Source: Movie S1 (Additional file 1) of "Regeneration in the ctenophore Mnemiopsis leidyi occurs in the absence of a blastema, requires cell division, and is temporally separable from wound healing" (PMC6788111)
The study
The authors injure juvenile cydippid-stage animals by puncture, by cutting them in half or by removing organs, and follow wound healing and regrowth with live imaging, cell-division labels and a drug that blocks division.

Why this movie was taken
It is part of the basic description of how small wounds behave; larger wounds were too hard to film. The surface epithelium of a live, otherwise untreated cydippid was pinched with sharp needles, leaving a roughly round gap about 200-400 µm across that exposes the mesoglea, the thick, mostly extracellular layer below, which also contains individual muscle and mesenchymal cells. The animal was held in transparent microgel on a slide under a cover slip. Single panel, grey-scale DIC (transmitted light); no fluorescent marker or dye. Stacks were taken every minute; the printed clock reads hours:minutes, 00:00 to 02:45. Scale bar 100 µm.

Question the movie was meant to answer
What happens to a small gap in the epithelium after puncture, what do cells at and around it do, and over what time?

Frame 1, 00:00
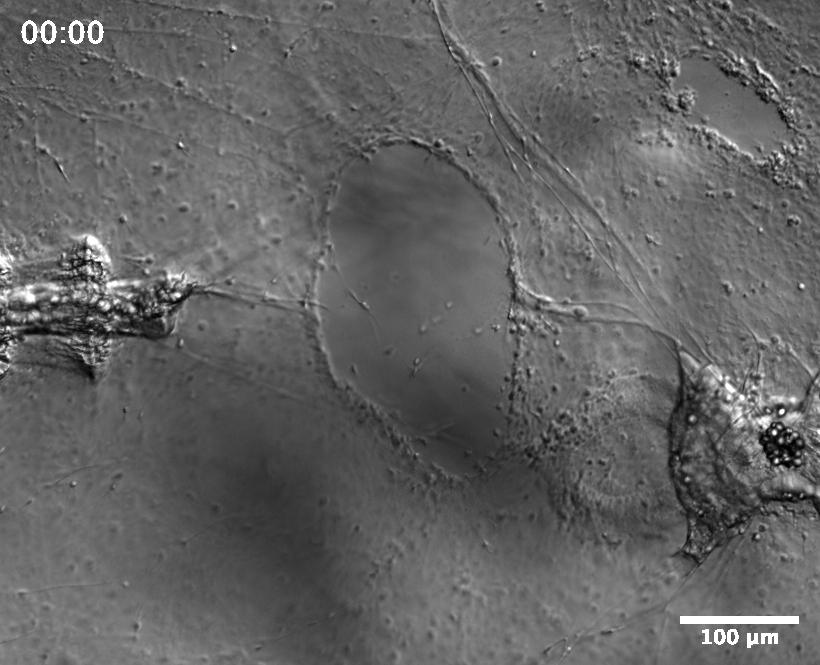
The body surface of a *Mnemiopsis* cydippid is a thin epithelial sheet lying on mesoglea, a soft, mostly extracellular gel crossed by muscle fibres and scattered mesenchymal cells. The sheet seals the animal and carries its locomotor system. The banded, refractile structure on one side of the wound is probably the end of a comb row. The structure opposite, with its grape-like dark cluster, is probably the apical organ and its statolith. The strands running from each toward the wound may be an interrupted ciliated groove, which in ctenophores carries the beat signal from the apical organ to the combs.

The puncture asks how this sheet restores continuity: by margin cells crawling inward, by a contractile cable, by recruiting cells from the mesoglea, or by division. DIC shows movement and shape but cannot identify actin or dividing cells directly.

At 00:00 the wound is open, an oval of about 155 by 280 µm. Its margin is a smooth, beaded rim of small rounded cells or granules, so the edge already looks coherent. The exposed mesoglea is nearly bare, with only a few slender cells or fibres. A second, smaller gap near the apical organ side has a more ragged rim heaped with rounded, possibly damaged cells. No closure can be judged yet.

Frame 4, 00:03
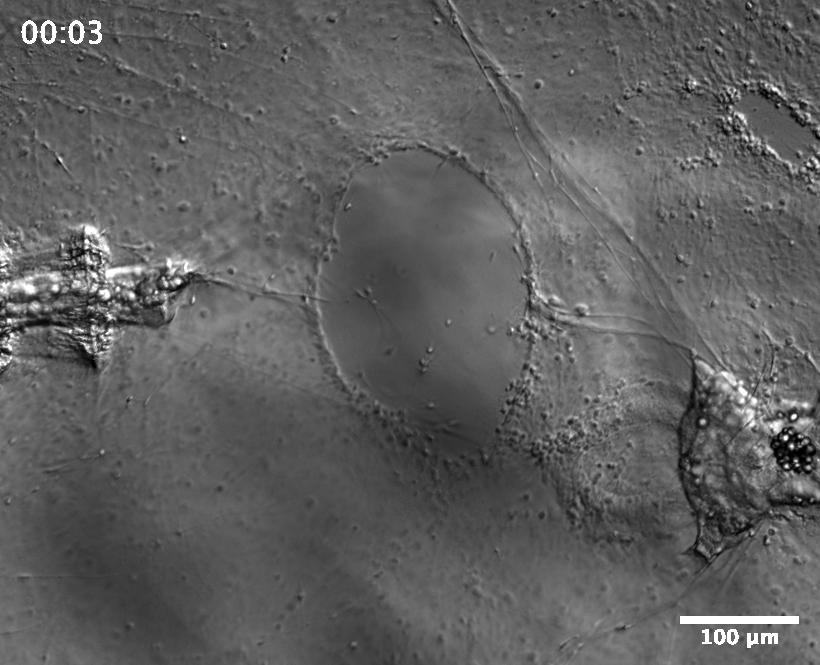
The wound is changing shape more than size: its gap becomes rounder, widening from about 155 to 175-180 µm while shortening from about 280 to 255-260 µm, so the exposed area is roughly constant. The margin on the apical organ side moves outward along with the organ and neighbouring strands, while the comb row side stays nearly still. The sheet is therefore being pulled or is relaxing on one side, perhaps through muscle contraction or recoil of the elastic mesoglea. Tension along the beaded rim could also round the hole, but with whole-tissue movement this is not evidence for a contractile cable.

The smaller gap also shifts away and its visible part narrows, which may be early closure, although it is drifting out of view.

In the exposed mesoglea, a slender cell near the comb row margin takes on a branched outline by 00:02-00:03, either by putting out processes or because a second slender cell crosses it. Both would suggest that mesenchymal cells are active. No collective migration to the edge is evident yet.

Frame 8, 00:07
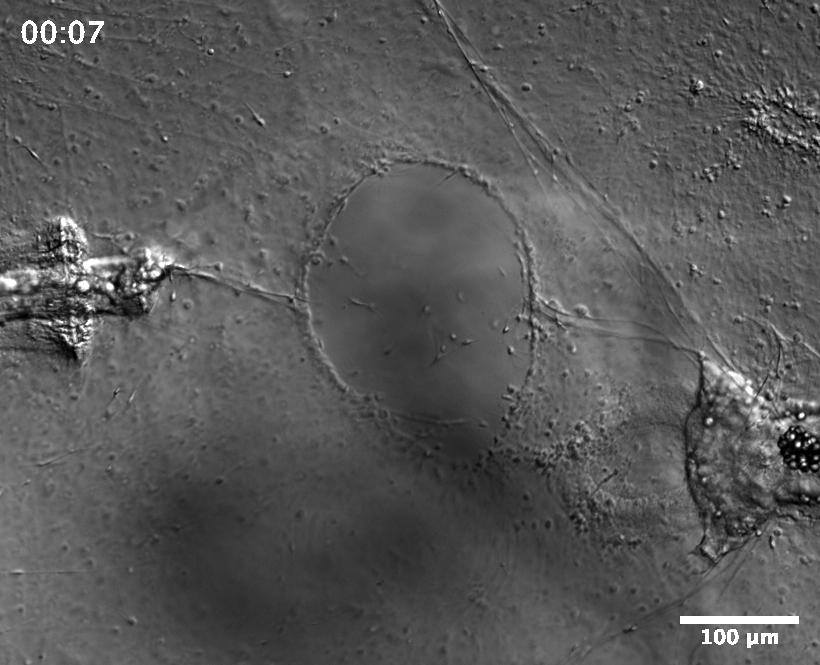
The large wound is still being reshaped rather than closed. It widens to about 190 µm and shortens to about 240 µm, so its area barely changes. The stretch now comes from the comb row side: the comb row retreats 15-20 µm and the nearby margin follows, while the strand between them keeps its length, so they probably move as one mechanically linked sheet. Muscle contraction or relaxation of the mesoglea could drive this, and rim tension may help round the gap.

The smaller gap does seem to be closing. Its bare space narrows and, by 00:06-00:07, granular rim cells fill the visible part. Such speed favours drawing together existing cells over division, although part of the gap lies out of view.

Within the large wound, mesenchymal cells are on the move. The branched outline near the comb row margin resolves at 00:04 into two slender cells, one of which travels some 20-25 µm to that margin and touches it with a thin process. From 00:05 small rounded cells leave a branched cell in the open gel and head toward the apical organ side, the first covering about 20 µm in two minutes while the branched cell shifts much less. Movement in opposite directions fits crawling better than drift of the gel. They do not yet line up at the edge.

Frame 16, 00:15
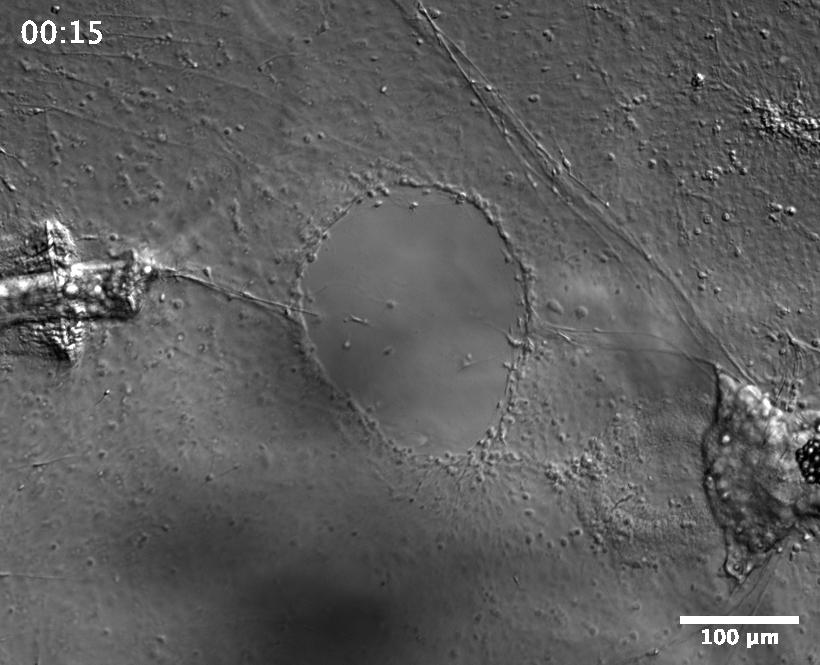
Mesenchymal cells now join the wound edge. At 00:07 several small cells lay free in the exposed mesoglea, short of the margin on the apical organ side. A short chain of them advances 25-30 µm by 00:11, about twice as far as the branched cell behind them, and they then sit against that margin; by 00:15 a clump of branched cells is attached where the strand meets it. Crawling through the mesoglea explains this better than focus or drift. The traffic is not all inward to the nearest edge: a cell in contact with the comb row-side margin leaves it and moves about 50 µm out into the gel.

The gap itself shrinks only slightly, to roughly 225-230 µm long, and any closure is partly masked by an abrupt stretch after 00:14, when the comb row pulls back and the wound widens from about 185 to 195 µm.

From 00:11 fine lines radiate outward from the lower end of the margin on its apical organ side, suggesting either tissue pulled toward the rim or elongated cells; DIC cannot distinguish them. The smaller wound, at the opposite end, still shows no bare space, consistent with closure.

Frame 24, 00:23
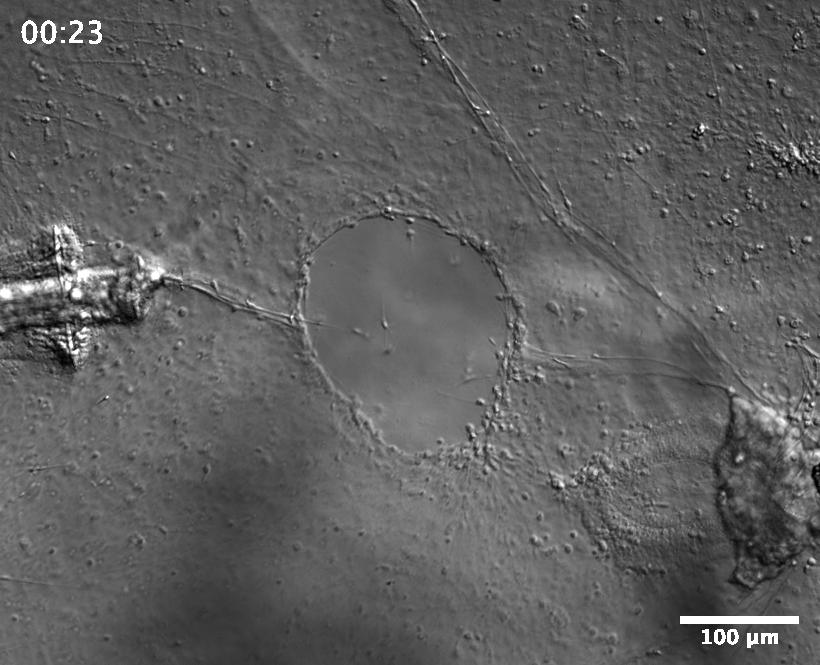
The margin has now begun true closure: the gap shrinks from about 192 by 227 µm to 178 by 198 µm, losing roughly a fifth of its area, mostly by 00:19. The apical organ-side edge advances inward while the organ itself moves slightly away, so tissue slack cannot explain that advance. The upper edge moves farthest, but the neighbouring long strand and sheet move the same way, so whole-tissue displacement contributes there. The rim stays smooth, with no broad sheet of cells visible ahead of it; crawling by thin protrusions or pull along the rim both remain possible.

Rounded cells now dot more of the apical organ-side and lower margin, strengthening the case for mesenchymal cells joining the edge. In the open gel, cells cross long distances in opposite directions. A slender cell with long leading and trailing processes runs about 75 µm from the upper part of the gel toward its middle between 00:18 and 00:23, some 15 µm per minute. A rounder cell goes the other way, roughly 65 µm to the upper margin. A third slender cell beside them hardly moves, so these two are probably migrating rather than drifting. Folds appear beside the lower comb row-side rim, perhaps where epithelium is gathering.

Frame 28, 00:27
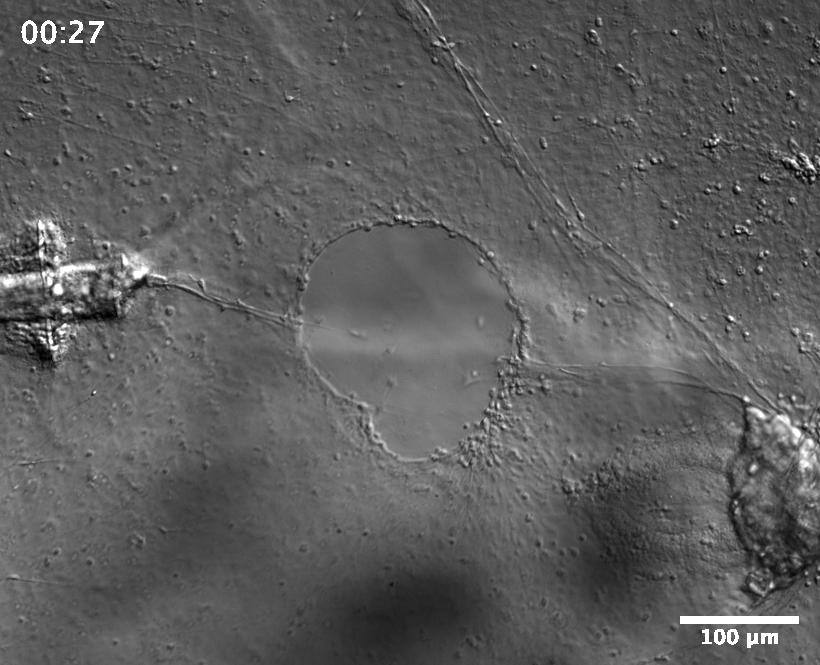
Net closure stalls while the margin reshapes unevenly. The comb row and the apical organ are each drawn away from the wound by about 15 µm, and the gap widens only from about 172 to 185 µm, with its length near 200 µm. The strand between comb row and wound now lengthens by nearly 20 µm, whereas it kept its length during the earlier pull. The surrounding tissue therefore takes up much of the stretch, as might happen if the rim resists opening, though slack in the strand could do the same.

The lower comb row-side margin, where folds appeared earlier, pushes inward as a small shoulder and narrows the lower part of the gap. Such local advance argues against purely uniform rim contraction; crawling cells or gathered epithelium are possible causes. Opposite, rounded cells remain packed at the edge, with fine lines still converging on them from the sheet, consistent with traction.

Mesogleal cells keep travelling through the open gel even as some soften in focus. What is probably the same slender cell that ran down from the upper gel continues about 50 µm toward the lower margin, and another leaves the neighbourhood of the upper apical organ-side rim and moves about 55 µm in four minutes.

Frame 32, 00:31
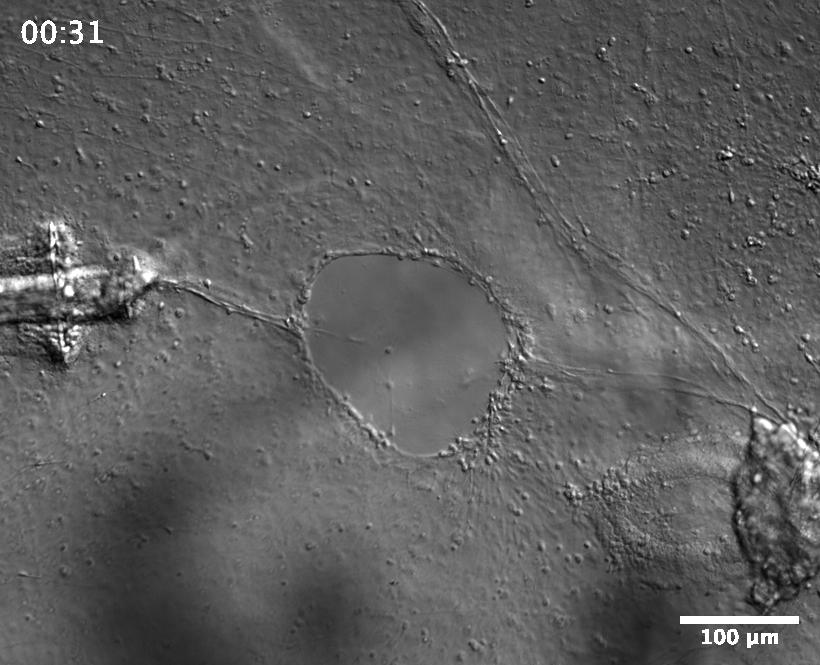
Closure resumes: the gap shrinks from about 188 by 200 µm to 170 by 170 µm, losing roughly a quarter of its area. The upper margin moves inward about 25 µm, progressively through the interval. The neighbouring long strand shifts only about 15 µm the same way, so displacement of the whole sheet explains part of this advance, not all. Narrowing comes mainly after 00:30, as the comb row springs back toward the wound and its strand shortens, so that portion probably reflects relaxation.

The lower comb row-side shoulder is pulled nearly straight by 00:29: its tip retreats while the recess beside it fills. This weakens my earlier reading of it as local crawling and better fits tension along the rim, possibly a contractile cable, though stretch across the sheet could also flatten it.

A mesogleal cell reaches that lower margin: two free cells lie close together below mid-gap at 00:28, and by 00:31 the leading one is at the rim, joined by a thin process to the second, about 40 µm behind in the gel. The leader has crossed the last stretch of open gel in about three minutes, faster than the margin itself moves there, so it probably crawled to the edge.

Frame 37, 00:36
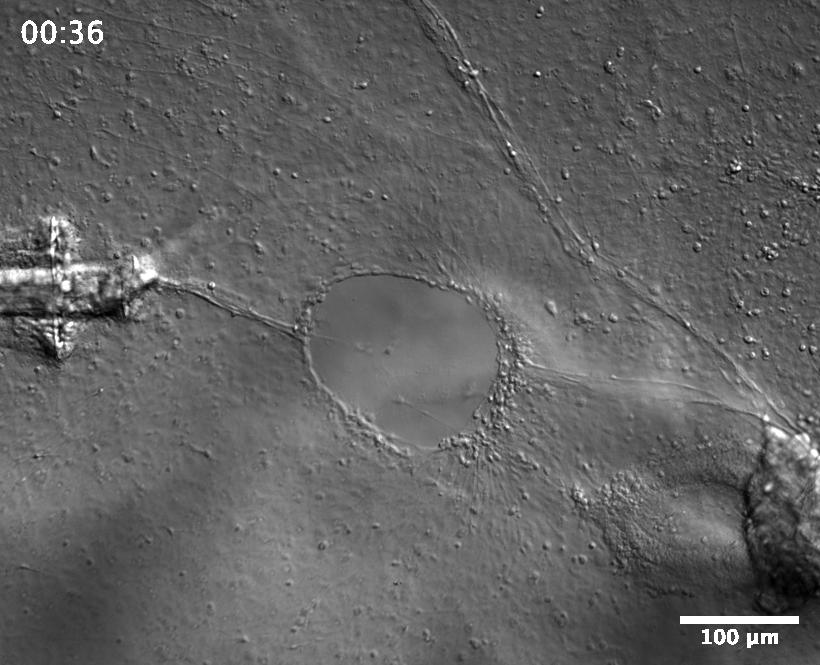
The wound keeps closing against an outward pull: the gap shrinks from about 166 by 169 µm to 162 by 144 µm, losing roughly a sixth of its area. The upper margin advances most, about 18 µm, and the lower end rises several µm. The path is not steady: by 00:35 the upper edge has slipped back nearly to its starting position, then it moves in sharply by 00:36. A reversal this quick implies that elastic or muscular strain of the sheet is superimposed on closure.

The apical organ shifts about 10 µm away, yet the margin facing it does not follow and the strand between them lengthens. This is consistent with a rim that resists stretch. Rounded cells now form a thicker band there and along the lower comb row-side edge; a shrinking perimeter would crowd them, so new recruitment need not be involved.

In the open gel, the process running to the lower margin is replaced by an oblique one toward the apical organ-side edge, probably a mesenchymal cell re-extending, unless focus changed.

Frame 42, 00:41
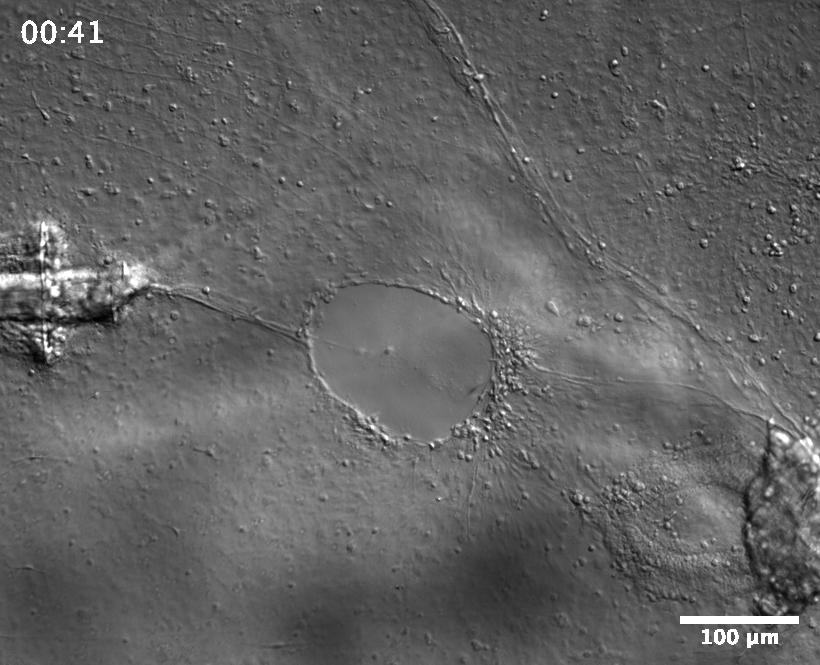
The wound keeps closing slowly, with the gap shrinking from about 160 by 145 µm to 153 by 135 µm, roughly a tenth of its area. The upper margin makes most of its advance by 00:38, during a whole-tissue shift, and largely keeps it after the comb row returns. The comb row then ends about 10 µm farther away, yet its side of the rim holds position and the strand lengthens, again consistent with a rim that resists stretch.

The apical organ-side edge moves in by several µm while the strand's attachment does not follow, so the rounded-cell band broadens, through crowding, recruitment or both. Fine lines now also fan out from the upper part of this margin, suggesting that traction or elongated cells extend beyond the lower fan.

The oblique process in the open gel disappears by 00:37, and a slender body then lies along the nearby apical organ-side margin, probably a mesenchymal cell attaching. The cell that bore the process rounds up, moves about 20 µm toward the lower margin by 00:40, where a fine process links it to the rim, and is no longer free at 00:41. It has probably joined the edge there, unless it left the focal plane.

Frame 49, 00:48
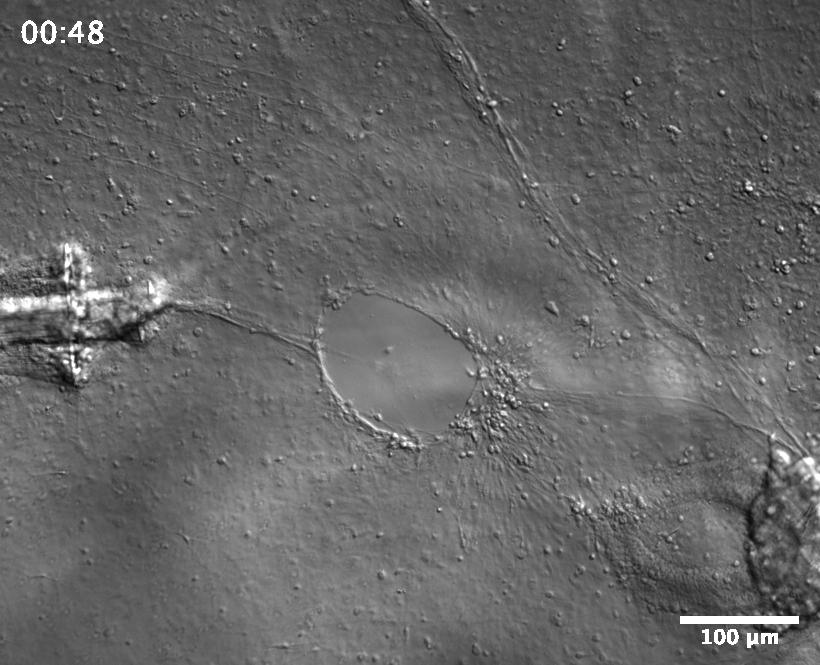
The margin closes on all but its lower end, mostly after 00:44, and the gap shrinks from about 155 by 135 µm to 136 by 128 µm, losing roughly a sixth of its area. The comb row drifts toward the wound by more than its side of the rim advances, so relaxation of the sheet could account for that part. The apical organ-side edge gains about 12 µm although the organ does not approach, which is better evidence for active closure.

The rounded-cell band behind this edge broadens and loosens, with its rear cells staying near the strand attachment. A thin, nearly cell-free border shows just ahead of it at 00:48. This weakens rim crowding as the sole explanation and leaves room for a thin crawling front. Fine lines fan out more widely around this end, consistent with traction on the surrounding sheet.

From 00:45 to 00:48 a small body in the open gel travels about 35 µm to this margin, while the margin moves the opposite way to meet it. This is probably another mesenchymal cell attaching, and its speed, over 10 µm per minute, matches the earlier crossings.

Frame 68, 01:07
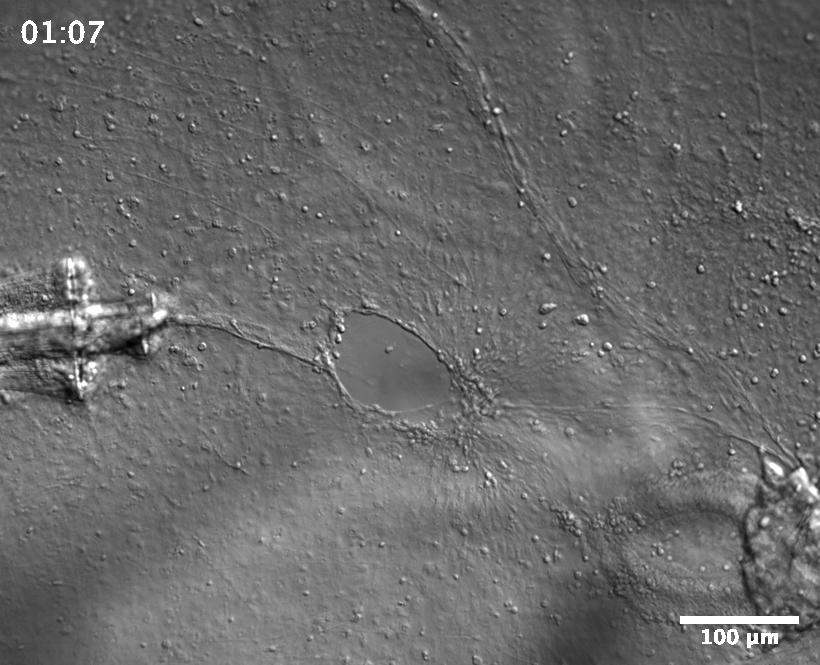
Closure is now steadier and faster: the gap shrinks from about 135 by 125 µm to 100 by 82 µm, losing about half its area, with only a brief widening around 00:58. Over the interval the comb row and apical organ both shift by about 12-15 µm, the comb row in an abrupt jump at 01:07, yet the lower margin has advanced nearly 20 µm the opposite way, mostly by 00:56, so the edge is actively closing.

The margin now also draws in the surrounding sheet. Both strand attachments move toward the gap while the comb row and apical organ barely approach it, so the strands lengthen. Fine lines converge more extensively on the upper and apical organ-side margins, as expected if the edge pulls on the tissue behind.

Rounded cells along the lower edge lag behind a clear border bounded by a thin line, well seen from 01:03. This strengthens the case for a thin crawling front there, although a process stretched along the rim would look similar and a contractile rim could act alongside. The apical organ-side band has become compacted.

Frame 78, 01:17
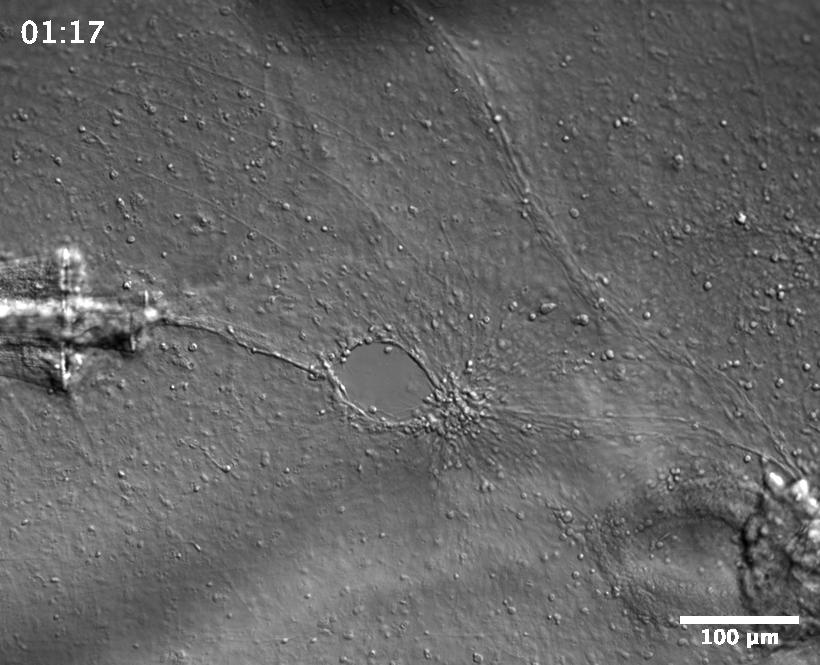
The margin keeps closing, with the gap shrinking from about 98 by 84 µm to 81 by 68 µm, roughly a third of its area, fastest after 01:15. The upper edge advances about 25 µm while the neighbouring long strand shifts only about 6 µm, and the apical organ-side edge gains about 18 µm with the organ nearly still, so most of this is active. The comb row pulls back several µm, but its side of the rim holds.

The lower edge instead slips outward about 10 µm by 01:09 and recovers only part. Its clear border narrows and rounded cells come to lie close to the rim, perhaps because a thin crawling front retracted or cells caught up with it.

Rounded cells gather into a compact rosette at the apical organ-side corner, with lines radiating into the sheet, as expected if tension focuses there and crowds them.

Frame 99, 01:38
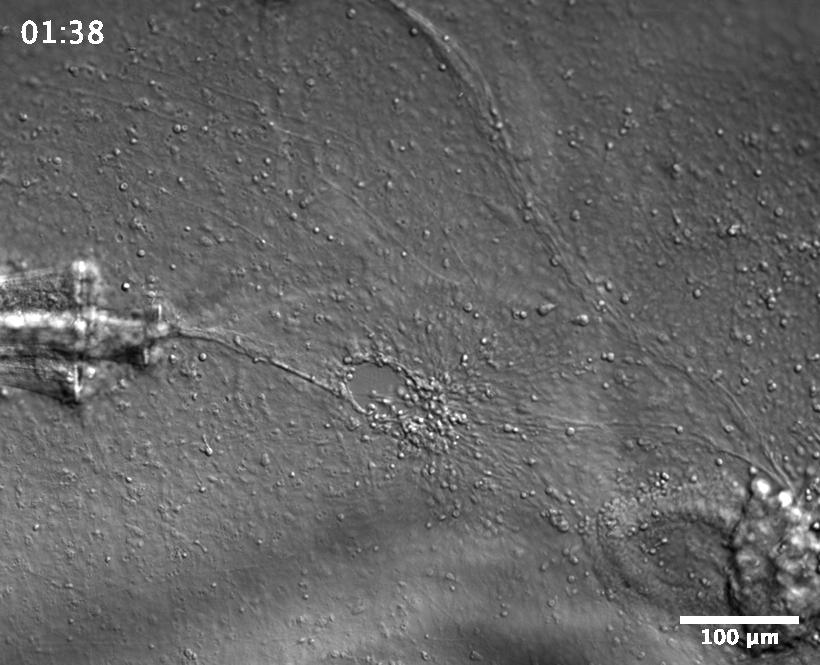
The margin keeps closing, with the gap shrinking from about 82 by 68 µm to 45 by 36 µm, roughly two-thirds of its area. Most is gone by 01:28, after a pause around 01:21-01:24; later closure is slower and uneven. The upper edge advances about 20 µm while cells in the sheet beyond it barely shift, so that part is active. The comb row and apical organ each come about 12 µm closer, so relaxation contributes on those sides, but the strand from the comb row still lengthens by about 10 µm, showing that the edge pulls on it.

Cells now span the gap with thin processes. From 01:24 fine processes reach over the bare gel, and by 01:28-01:29 an arc of them, carrying a few rounded cells, runs from the upper to the lower margin about 20 µm ahead of the rosette and cuts off that corner. The rosette's rounded cells then loosen and spread into the space behind the arc. At 01:32-01:36 a spindle-shaped cell with long processes stretches across the remaining opening. Bridging by protrusive cells therefore contributes to closure here, with rim contraction possibly acting alongside. DIC cannot say whether these cells are mesenchymal or epithelial. Lines still radiate from the rosette, consistent with traction.

